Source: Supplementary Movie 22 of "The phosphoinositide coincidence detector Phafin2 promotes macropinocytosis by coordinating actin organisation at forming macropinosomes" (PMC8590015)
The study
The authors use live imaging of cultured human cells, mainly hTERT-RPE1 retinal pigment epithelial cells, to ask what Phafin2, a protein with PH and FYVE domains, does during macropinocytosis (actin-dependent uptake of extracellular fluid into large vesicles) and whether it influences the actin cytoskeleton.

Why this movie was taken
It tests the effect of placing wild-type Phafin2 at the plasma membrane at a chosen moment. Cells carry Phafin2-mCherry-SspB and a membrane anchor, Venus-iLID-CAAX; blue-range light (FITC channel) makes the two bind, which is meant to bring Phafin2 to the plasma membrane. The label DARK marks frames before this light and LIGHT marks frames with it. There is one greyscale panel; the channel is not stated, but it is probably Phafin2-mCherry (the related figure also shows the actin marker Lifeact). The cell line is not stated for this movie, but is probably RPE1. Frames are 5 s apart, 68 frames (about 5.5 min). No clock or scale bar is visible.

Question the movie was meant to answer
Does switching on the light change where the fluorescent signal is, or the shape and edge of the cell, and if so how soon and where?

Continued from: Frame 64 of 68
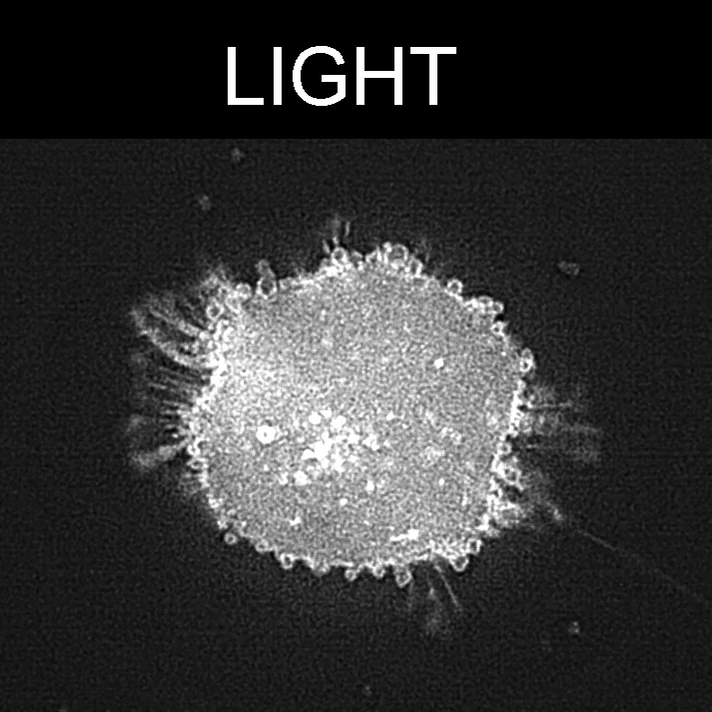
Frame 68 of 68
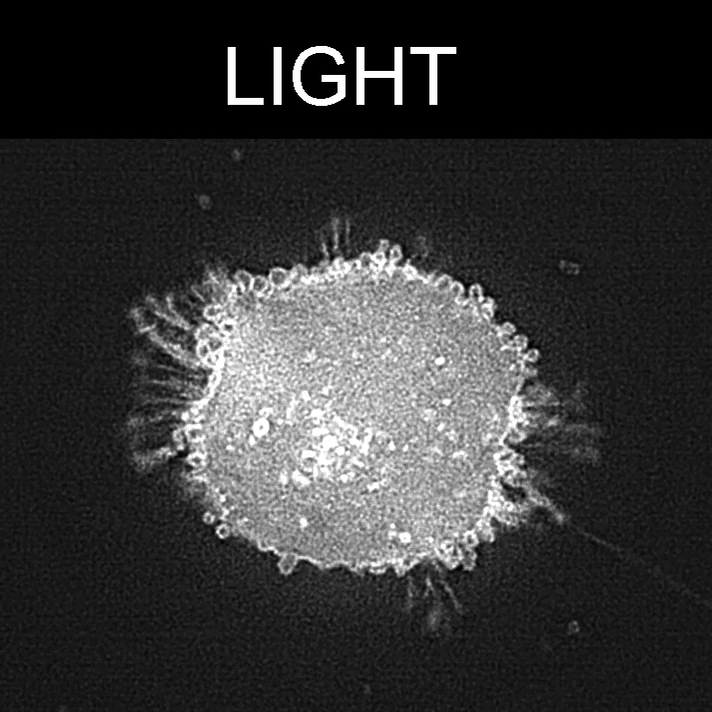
The cell ends the movie still contracted and blebbing, with cortical failure and repair roughly balanced but shifting around its edge. Over the last 20 s the evenly spaced lobes on the lower margin flatten, leaving a mostly smooth outline, while blebs multiply along the upper-right margin and enlarge beside the left fibres. Cortex is probably rebuilding in one region as it weakens in another. The retraction fibres hold and no lamella returns by 300 s after the first light frame.

The probable macropinosome regains a small, thick-rimmed lumen but shifts slightly outward, so its earlier approach to the central endosomes was not sustained. Those endosomes loosen into smaller spots and short chains, still bright.

Overall, the signal outlines the plasma membrane within about 5 s of the first light frame, and obvious blebs follow at 35 s. Withdrawal does not simply come last: the right corner was already retreating around light onset and left strands by 10 s, before the lower, top and left sides pulled in one after another. The spread of blebbing and contraction fits Phafin2 recruitment disturbing the actin cortex, but the start on the right cannot be credited to it, and excluding a light effect would need illuminated cells with a control construct.

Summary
The light switch is designed to tie Phafin2 to the plasma membrane, just above the actin cortex that powers ruffling and macropinocytosis. In the dark (frames 1–7, 0–30 s), the signal was mainly cytosolic with endosome-like puncta, which fits Phafin2-mCherry and not the anchor, since Venus-iLID-CAAX should outline the membrane at all times. The cell ruffled vigorously, and its right corner had begun to draw in. Light begins at frame 8 (35 s). Five seconds later the diffuse signal dimmed and a patchy membrane outline appeared; the signal over the cell centre levelled off about a fifth lower by 15 s of light. Blebs became obvious at about 35 s of light and replaced ruffles over the following half minute. The body withdrew in sequence: the right corner (strands from about 10 s of light), the lower protrusion (40–60 s), the top (75–85 s) and the left side (mainly 125–190 s), leaving retraction fibres whose outer ends held. Its footprint shrank by about a quarter and had nearly stopped shrinking by 235 s, but blebs kept swelling and retracting to 300 s, and no lamella re-formed. This suggests a cortex that is locally weak or poorly attached yet still able to contract, though the movie shows neither actin nor myosin directly. The puncta stayed bright and gathered centrally.

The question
Yes, both change. The signal shifts toward the plasma membrane between frames 8 and 9, about 5 s after the first light frame, first along the upper-left notch, the top and the lower-left folds; frame 13 shows it clearly against frame 1. Shape follows: blebs by about 35 s (frames 15–17), spreading around most of the margin by frame 30, with contraction spreading from the right corner and lower protrusion to the top and left. The right corner's retreat started in the last dark frames, so it is not a clean light response. Cause is only partly answered here: a focus shift or gap may contribute near frame 8, and this is one cell without an illuminated control or a return to darkness. Two other movies of the study help. Recruiting Phafin2 with rapamycin, with no light switch, also gives a membrane outline, then blebs and retraction (Supplementary Movie 23), so blue light alone is an unlikely cause. A second light-switched cell blebs too (Supplementary Movie 24). Neither tests recruitment of an inert protein.

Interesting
1. Endosomal puncta stay bright while the cytosolic haze falls, so the membrane may capture mainly free Phafin2, leaving a PI3P-bound pool in place. Moderate confidence, since less haze also makes puncta stand out and many are saturated. Test: measure both pools in cells with an endosome marker, with and without a Vps34 inhibitor.

2. Blebbing trails the outline by about 30 s, much longer than recruitment itself (iLID half-time about 5 s in HeLa cells [PMC10393062]). Recruited Phafin2 may need time to act through cortical actin turnover or myosin. The delay is fairly certain, its mechanism a guess; in Supplementary Movie 24 the bleb rims carry Phafin2 but little Lifeact while stress fibres persist, which fits weak cortex beneath blebs. Test: image ezrin and myosin II during recruitment, vary the light dose, inhibit ROCK, and compare Phafin2 mutants with SspB alone.

3. A probable macropinosome appears near the lower-left margin around light onset, moves inward, narrows by about a fifth over the first 95 s of light, then keeps its outer width and an increasingly dense rim to the end with no resolved fusion. Untethered Phafin2 coats macropinosomes in two phases, just after scission and again at the endosome-like stage [PMC8325962]; the later brightening could be that second phase, or membrane anchor carried in from the surface. Low to moderate confidence, because focus and saturation alter its lumen. Test: image fluorescent dextran, Venus and Rab markers in 3D.

